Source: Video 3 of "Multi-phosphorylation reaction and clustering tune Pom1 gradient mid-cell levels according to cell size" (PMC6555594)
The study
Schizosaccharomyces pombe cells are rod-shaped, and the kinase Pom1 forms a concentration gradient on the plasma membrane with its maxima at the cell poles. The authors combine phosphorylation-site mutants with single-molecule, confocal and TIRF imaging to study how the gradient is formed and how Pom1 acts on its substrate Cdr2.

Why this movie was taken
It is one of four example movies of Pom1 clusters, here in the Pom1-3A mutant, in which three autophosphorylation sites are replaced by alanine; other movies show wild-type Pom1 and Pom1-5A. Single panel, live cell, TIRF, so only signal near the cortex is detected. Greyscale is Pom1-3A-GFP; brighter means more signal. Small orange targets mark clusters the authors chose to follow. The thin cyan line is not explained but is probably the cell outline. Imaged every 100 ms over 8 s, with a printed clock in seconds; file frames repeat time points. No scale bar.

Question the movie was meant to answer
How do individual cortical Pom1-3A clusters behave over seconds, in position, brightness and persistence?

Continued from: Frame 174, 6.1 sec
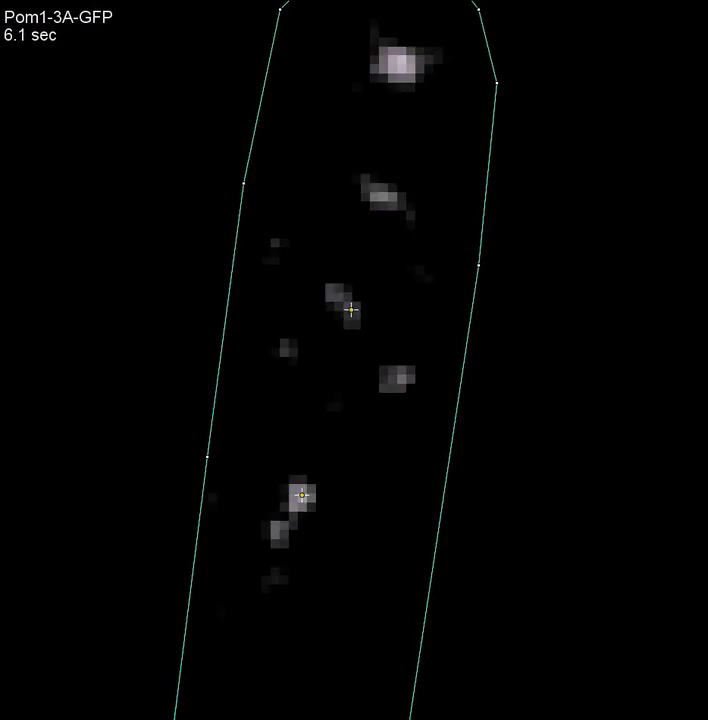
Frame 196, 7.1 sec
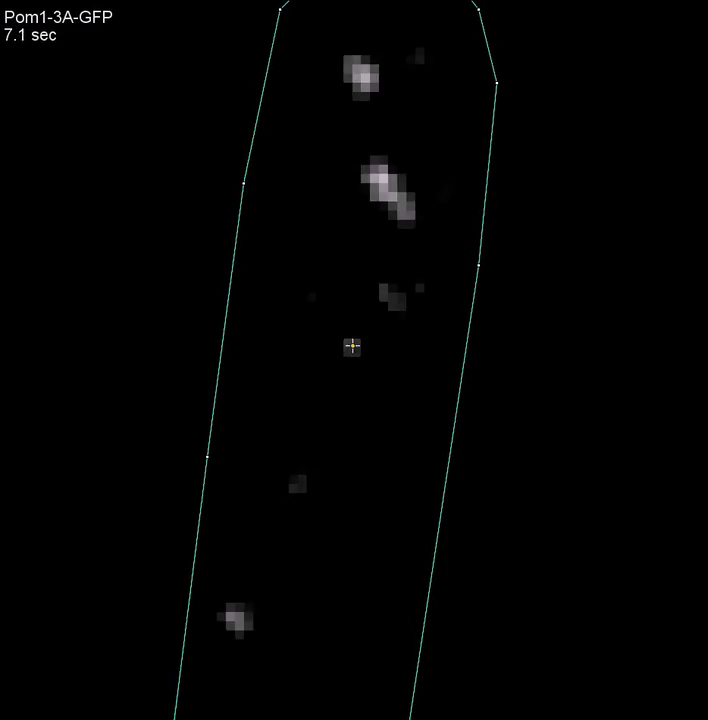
Pom1-3A drains from the lower followed assembly and does not regain a strong core there by 7.1 s. The core is bright at 6.3 s, a trace at 6.4 s and undetected at 6.5 s, after which tracking stops. The faint spot near that site at 7.0-7.1 s could be residual or newly bound molecules.

Behind the pole, a weak assembly builds sharply by 6.6 s and stays intense until 6.9 s, then dims to an elongated patch. Its peak switches ends, fitting exchange among unresolved clusters. Its growth rules out uniform bleaching as the sole cause of losses. The polar signal shifts about four pixels, but both sites were occupied at 6.3 s, so the cluster did not simply travel.

The uppermost followed cluster refills at 6.4-6.5 s and most strongly at 6.8 s, so its loss in the last note was not final; it stays visible at 6.9-7.0 s and is almost gone at 7.1 s. It alternates by three to four pixels along the cell, through wider diffusion or replacement by neighbours. On the opposite flank, the assembly mid-cell of it also weakens, refills at 6.8-7.0 s and is undetected by 7.1 s. Toward mid-cell, an intermittent flank spot strengthens at 7.1 s.

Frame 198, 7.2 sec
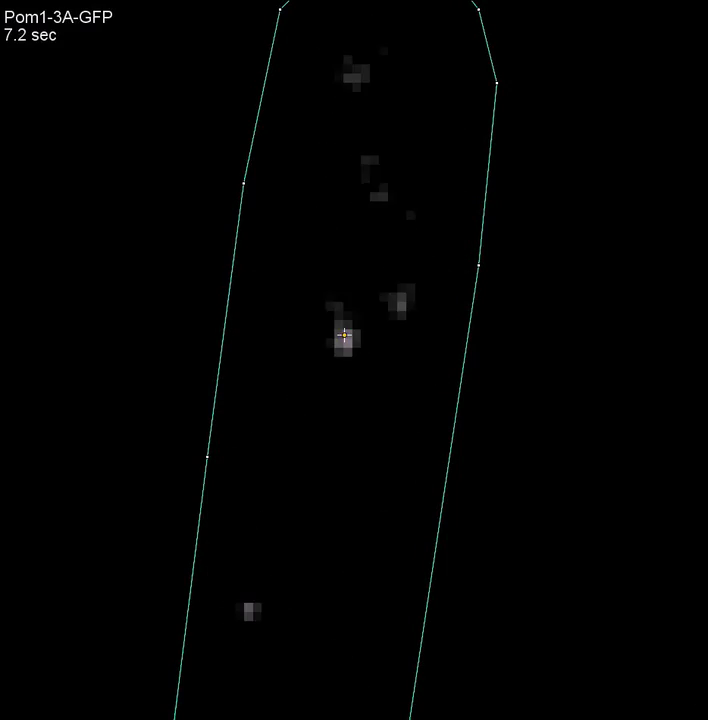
Pom1-3A reappears at the uppermost followed site while cortical signal behind the pole collapses, all within 100 ms. The followed cluster goes from barely detected to the strongest signal on a now very dim membrane, within about one to two camera pixels of its last position and with a faint tail toward the pole. A dim neighbour on its opposite-flank side also brightens almost in place. Yet another refill near the same site fits repeated rebinding or local capture of diffusing molecules, though GFP blinking or a brief depth change could contribute.

Behind the pole, the elongated patch breaks into weak fragments, and the polar cluster also fades. Defocus or bleaching across the field would not brighten the followed pair, so local dispersal or unbinding is plausible; the patch is too far away to assume it supplied them.

Toward mid-cell, the intermittent flank spot persists but shrinks, while the fainter spot poleward of it is no longer detected.

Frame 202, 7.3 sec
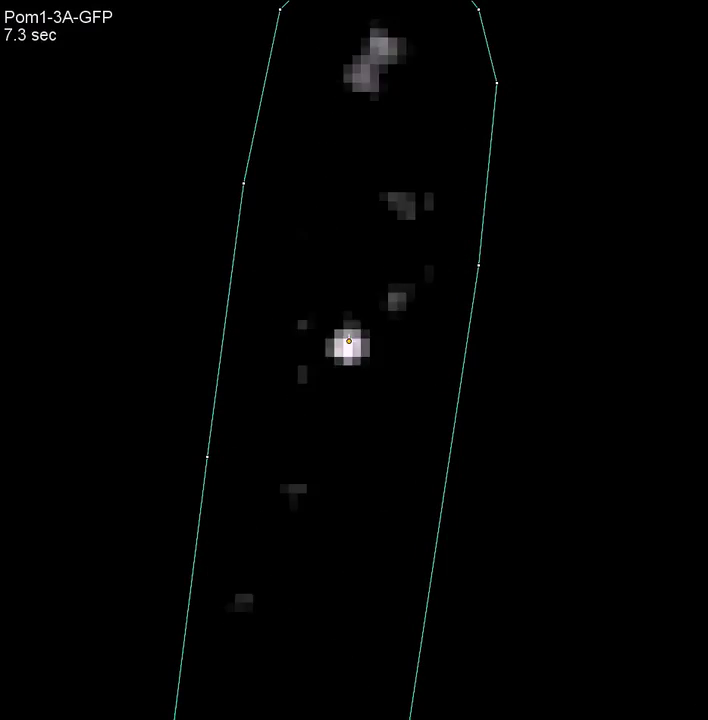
Pom1-3A keeps accumulating at the uppermost followed site, so the refill seen 100 ms ago is now less likely to be photon noise. The cluster grows brighter and rounder, its centre shifting about a pixel toward mid-cell as its poleward tail shrinks. Local capture or new binding is probable. The tail may have merged into the cluster, but seems too faint to supply the whole gain.

At the pole, the assembly whose fading I reported in the last note returns as two touching lobes. The tipward lobe lies where only a trace was present, about four pixels from the other, so this looks like recruitment or local convergence at two neighbouring sites rather than one cluster moving; GFP blinking may contribute. Behind it, the tipward fragment vanishes while signal near the other broadens modestly.

The followed cluster's neighbour on the opposite-flank side stays nearly in place without a similar gain, so the rise is local. Toward mid-cell, the intermittent flank spot weakens, and a faint spot poleward of it, at the old lower followed site, is again detectable, either rebound or briefly below detection.

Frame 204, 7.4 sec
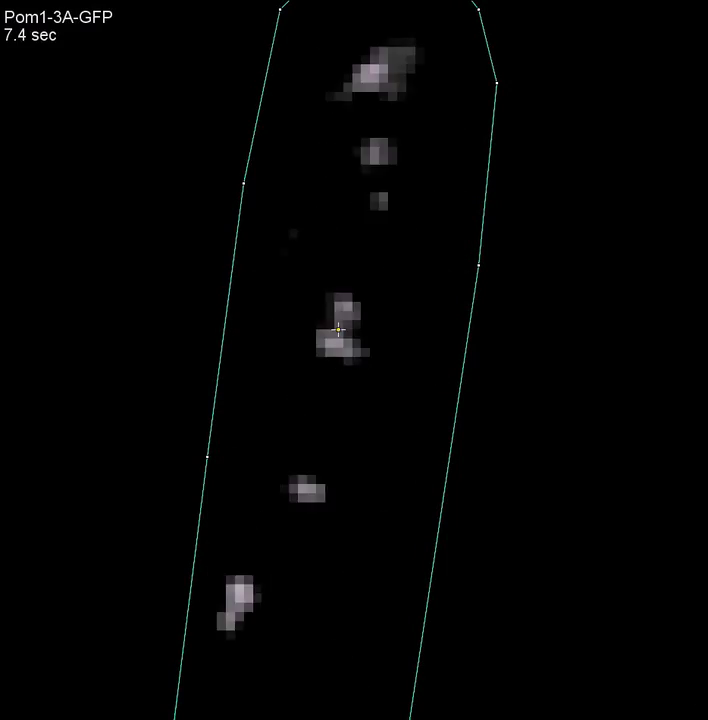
Pom1-3A spreads out at the uppermost followed site but does not yet leave it. The round core dims within 100 ms and becomes a broader, two-lobed patch, yet the signal summed over the site falls by less than a tenth, so redistribution along the membrane explains this step better than unbinding. One lobe stays within about two pixels of the old core, while the other appears about four pixels poleward; a separate cluster may be arriving there as the core loses molecules, which would look the same. The tracking marker now sits between the lobes, so its small poleward step is not reliable evidence of motion. The neighbour on the opposite-flank side is no longer detected.

Toward mid-cell, both faint spots brighten strongly within one to two pixels of their places, and the flank one gains a short tail. The more poleward of them lies at the lower followed site that was vacated at 6.5 s, so that site refills weakly too. Local binding or convergence is plausible, though one frame cannot exclude blinking. These gains argue against uniform bleaching or defocus, and the sites are too distant to assume transfer from the followed cluster.

At the pole, the tipward lobe fades while its partner brightens, and a new spot appears behind them.

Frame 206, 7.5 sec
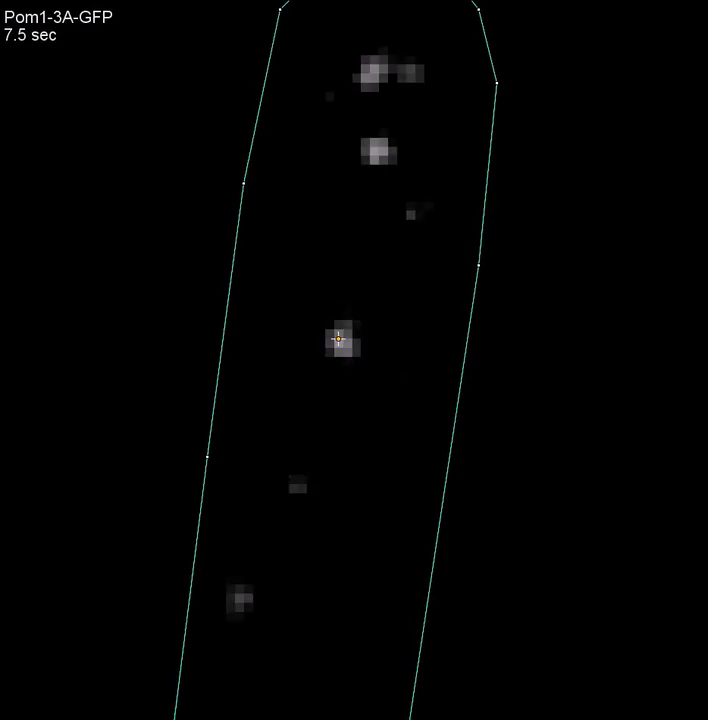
Pom1-3A contracts back to one compact cluster at the uppermost followed site. The poleward lobe falls to a faint trace, while the other stays within about a pixel of its place. The remaining core does not become clearly brighter, so a merger is not shown; the lobe's molecules may have unbound, dispersed or blinked. This favours a brief neighbouring assembly over lasting spread of the followed cluster.

Toward mid-cell, both spots lose most of the signal gained 100 ms ago, nearly in place, and the flank one loses its tail. The binding or convergence I called plausible there built nothing lasting, and blinking or noise now explains it equally well.

Behind the polar cluster, the new spot holds its position and strengthens slightly, so recruitment or local convergence is more credible, and a uniform focus change cannot explain the mid-cell losses. The polar assembly itself separates into a main cluster and a weaker spot toward the opposite flank.

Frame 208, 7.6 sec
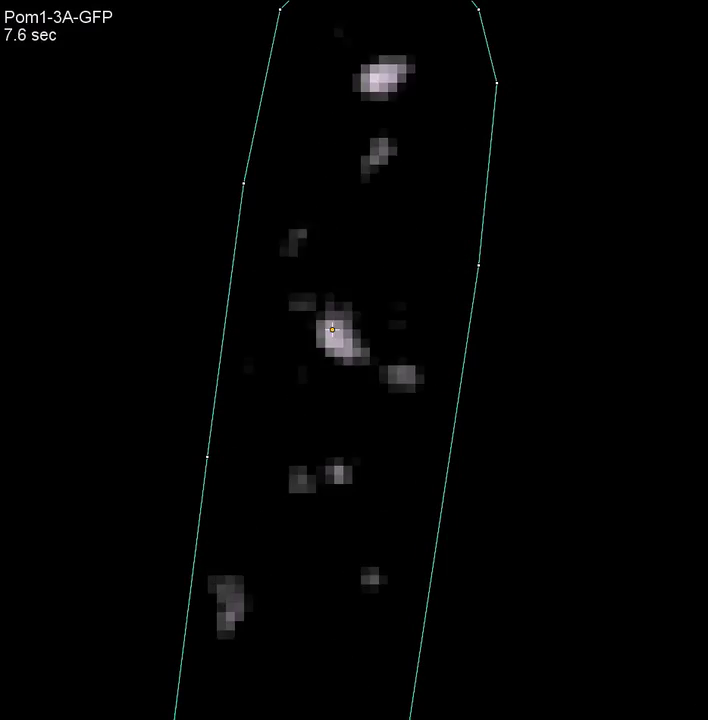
Pom1-3A accumulates at several separate cortical sites within 100 ms, most strongly at the uppermost followed cluster. The core of that cluster brightens within about a pixel of its place and extends an arm toward mid-cell and the opposite flank. Beyond the arm, a distinct spot appears where nothing was detectable at 7.5 s. It lies about eight pixels from the core, close to an opposite-flank site that was occupied on and off from 4.5 to 7.0 s, so binding or capture at a reused site is plausible, but a fragment travelling from the core would look the same.

Toward mid-cell, two spots appear on the opposite-flank side of the existing pair, and the flank spot of that pair spreads into an elongated patch. Molecules arriving from the cytosol or gathering from dispersed membrane pools could supply these gains, but blinking and noise remain possible for the faint ones.

The main polar cluster also strengthens, and its weaker companion is no longer separate, so the separation seen in the last note was brief or only apparent. The spot behind it dims and develops a tail, weakening the case for sustained recruitment there. These opposite changes argue against focus or illumination alone.

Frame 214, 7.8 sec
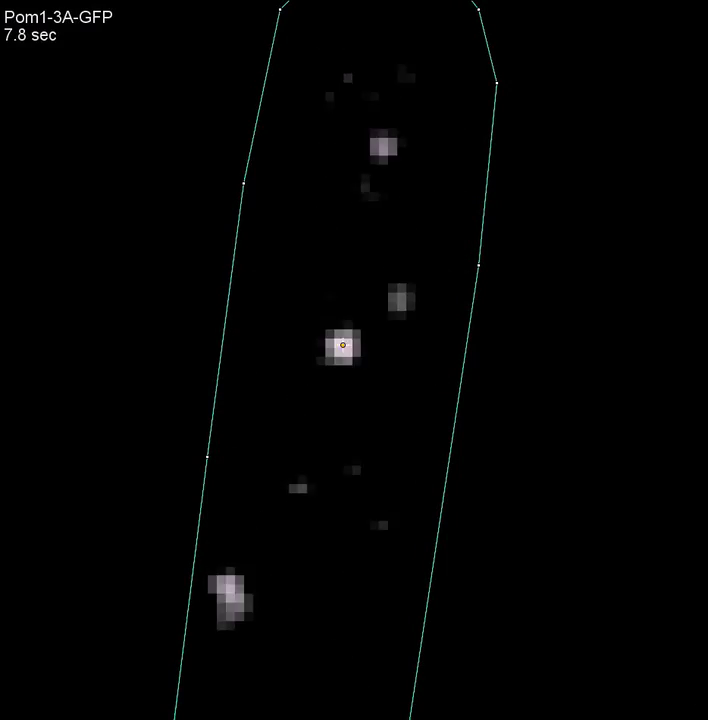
Pom1-3A almost clears from the pole while gathering again into a compact core at the uppermost followed site. The polar cluster shrinks to a spot about three pixels away at 7.7 s, then leaves only traces at 7.8 s, fitting dispersal or unbinding. The assembly behind it brightens at 7.7 s, then persists as one dimmer spot as its mid-cell neighbour fades; transfer from the pole is possible but not shown.

The followed cluster dims and then brightens as its arm disappears, shifting about two pixels toward mid-cell overall. This could be confined motion, or the arm and core converging. The spot beyond the arm vanishes by 7.7 s, weakening the case for local capture there. Poleward on the opposite flank, a trace becomes a spot that holds for two frames, so binding is more credible.

Toward mid-cell, the flank patch shrinks and then refills while its neighbours fade, which again argues against uniform bleaching or defocus.

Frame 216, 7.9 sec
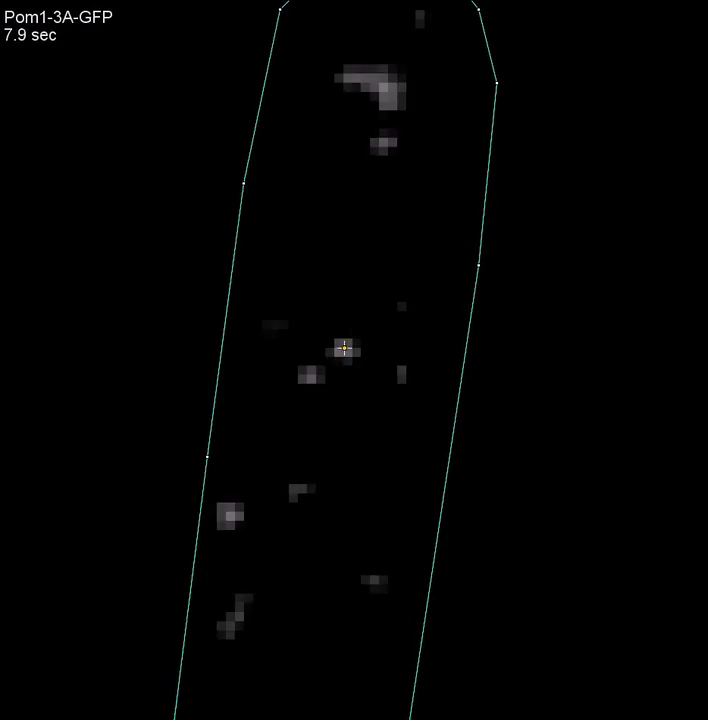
Pom1-3A returns to the pole within 100 ms, so the clearing in the last note was brief and says little about lasting unbinding. A broad, uneven patch forms where only traces remained, while the spot behind it dims almost in place. New binding or local convergence is plausible, though blinking or membrane depth could contribute.

The uppermost followed cluster dims sharply, within about a pixel of its place, as a separate spot appears about five pixels away toward mid-cell and the flank. The cluster may have shed molecules to it, but the new spot holds far less signal than was lost, and partial unbinding plus independent recruitment would look the same. Poleward on the opposite flank, the spot I found credible falls to a trace after two frames.

Toward mid-cell, the flank patch thins to a weak strand while a compact spot appears about nine pixels poleward of the patch's former centre. With signal still at the old site, this does not establish travel. The gains rule out uniform bleaching or defocus as the sole cause of these losses.

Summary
From other work, Pom1 binds the membrane near the poles once Tea4-phosphatase has dephosphorylated it, then diffuses and detaches after autophosphorylation (PMC4547846), which limits how much reaches Cdr2 at mid-cell. Clusters may also bind and release as preformed units (PMC6524964). Pom1-3A cannot be phosphorylated at three autophosphorylation sites.

At 0.0 s, Pom1-3A forms dense assemblies at the pole and well back along one flank. By 0.8 s the large flank patch has resolved into lobes. The lower followed assembly stays almost in place but repeatedly dims and refills (dips near 1.7, 4.2, 4.9 and 5.7 s) until it empties at 6.5 s; weak signal recurs there from 7.0 s. The upper followed cluster, tracked from 0.2 s, fades and refills several times, most strikingly at 6.8 and 7.2-7.3 s. Two opposite-flank clusters each last about 2 s. The polar cluster nearly vanishes and returns at 2.5-2.7, 4.0-4.4 and 7.8-7.9 s. Displayed signal falls to about a tenth by the end. It also falls, to about 15-30%, in one wild-type and one Pom1-5A cell filmed the same way, so photobleaching probably contributes, but local gains show that it is not the only process.

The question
The movie answers this partly. For position, the large clusters mostly jitter within one to three camera pixels over seconds; the lower cluster's typical displacement grows only from about 0.6 pixel after 0.1 s to 0.95 pixel after 2 s (0.0-3.7 s), as expected for confined motion plus localisation error. For brightness, clusters change strongly within 100-200 ms, often without moving (7.2-7.3 and 7.8-7.9 s). In about the first 4 s, however, distant regions often brighten and dim together (dips at 0.3, 1.4 and 2.5 s), so shared illumination or focus changes probably add to those fluctuations; later changes are mostly local. For persistence, many faint spots last one or two frames, some clusters about 2 s, and the two main followed sites remain occupied, with dips, for over six seconds. Exchange, blinking, depth and noise are not separated, and gaps or touching neighbours make cluster identity uncertain. One cell per genotype cannot show whether the mutation prolongs persistence or extends travel.

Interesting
1. Pom1-3A refills sites it had nearly vacated (lower site at 5.2-5.6, 6.1 and weakly 7.4 s; upper site at 6.4-6.5, 6.8 and 7.2-7.3 s; an opposite-flank site on and off from 4.5 to 7.0 s). Remnants or local membrane features may favour recapture. My confidence is moderate that refilling recurs and low on the cause. Bleaching single clusters would test whether fresh molecules arrive; randomised positions would test whether sites recur beyond chance, and membrane-tethered GFP would control for blinking and shared flicker.

2. The upper followed cluster ends about six camera pixels nearer mid-cell than at 0.8 s. About four of these come after 6.3 s, just after the site had almost emptied, so replacement by a neighbour looks at least as likely as diffusion down the gradient. My confidence is low. Sparse two-colour labelling and many tracks would test for directional bias.

3. Dense assemblies sit well back along the flank at 0.0 s. Incomplete autophosphorylation might let clusters travel further, or TIRF may miss the curved tip. My confidence is low on the cause. Confocal profiles of wild-type and 3A cells at matched expression would separate these.

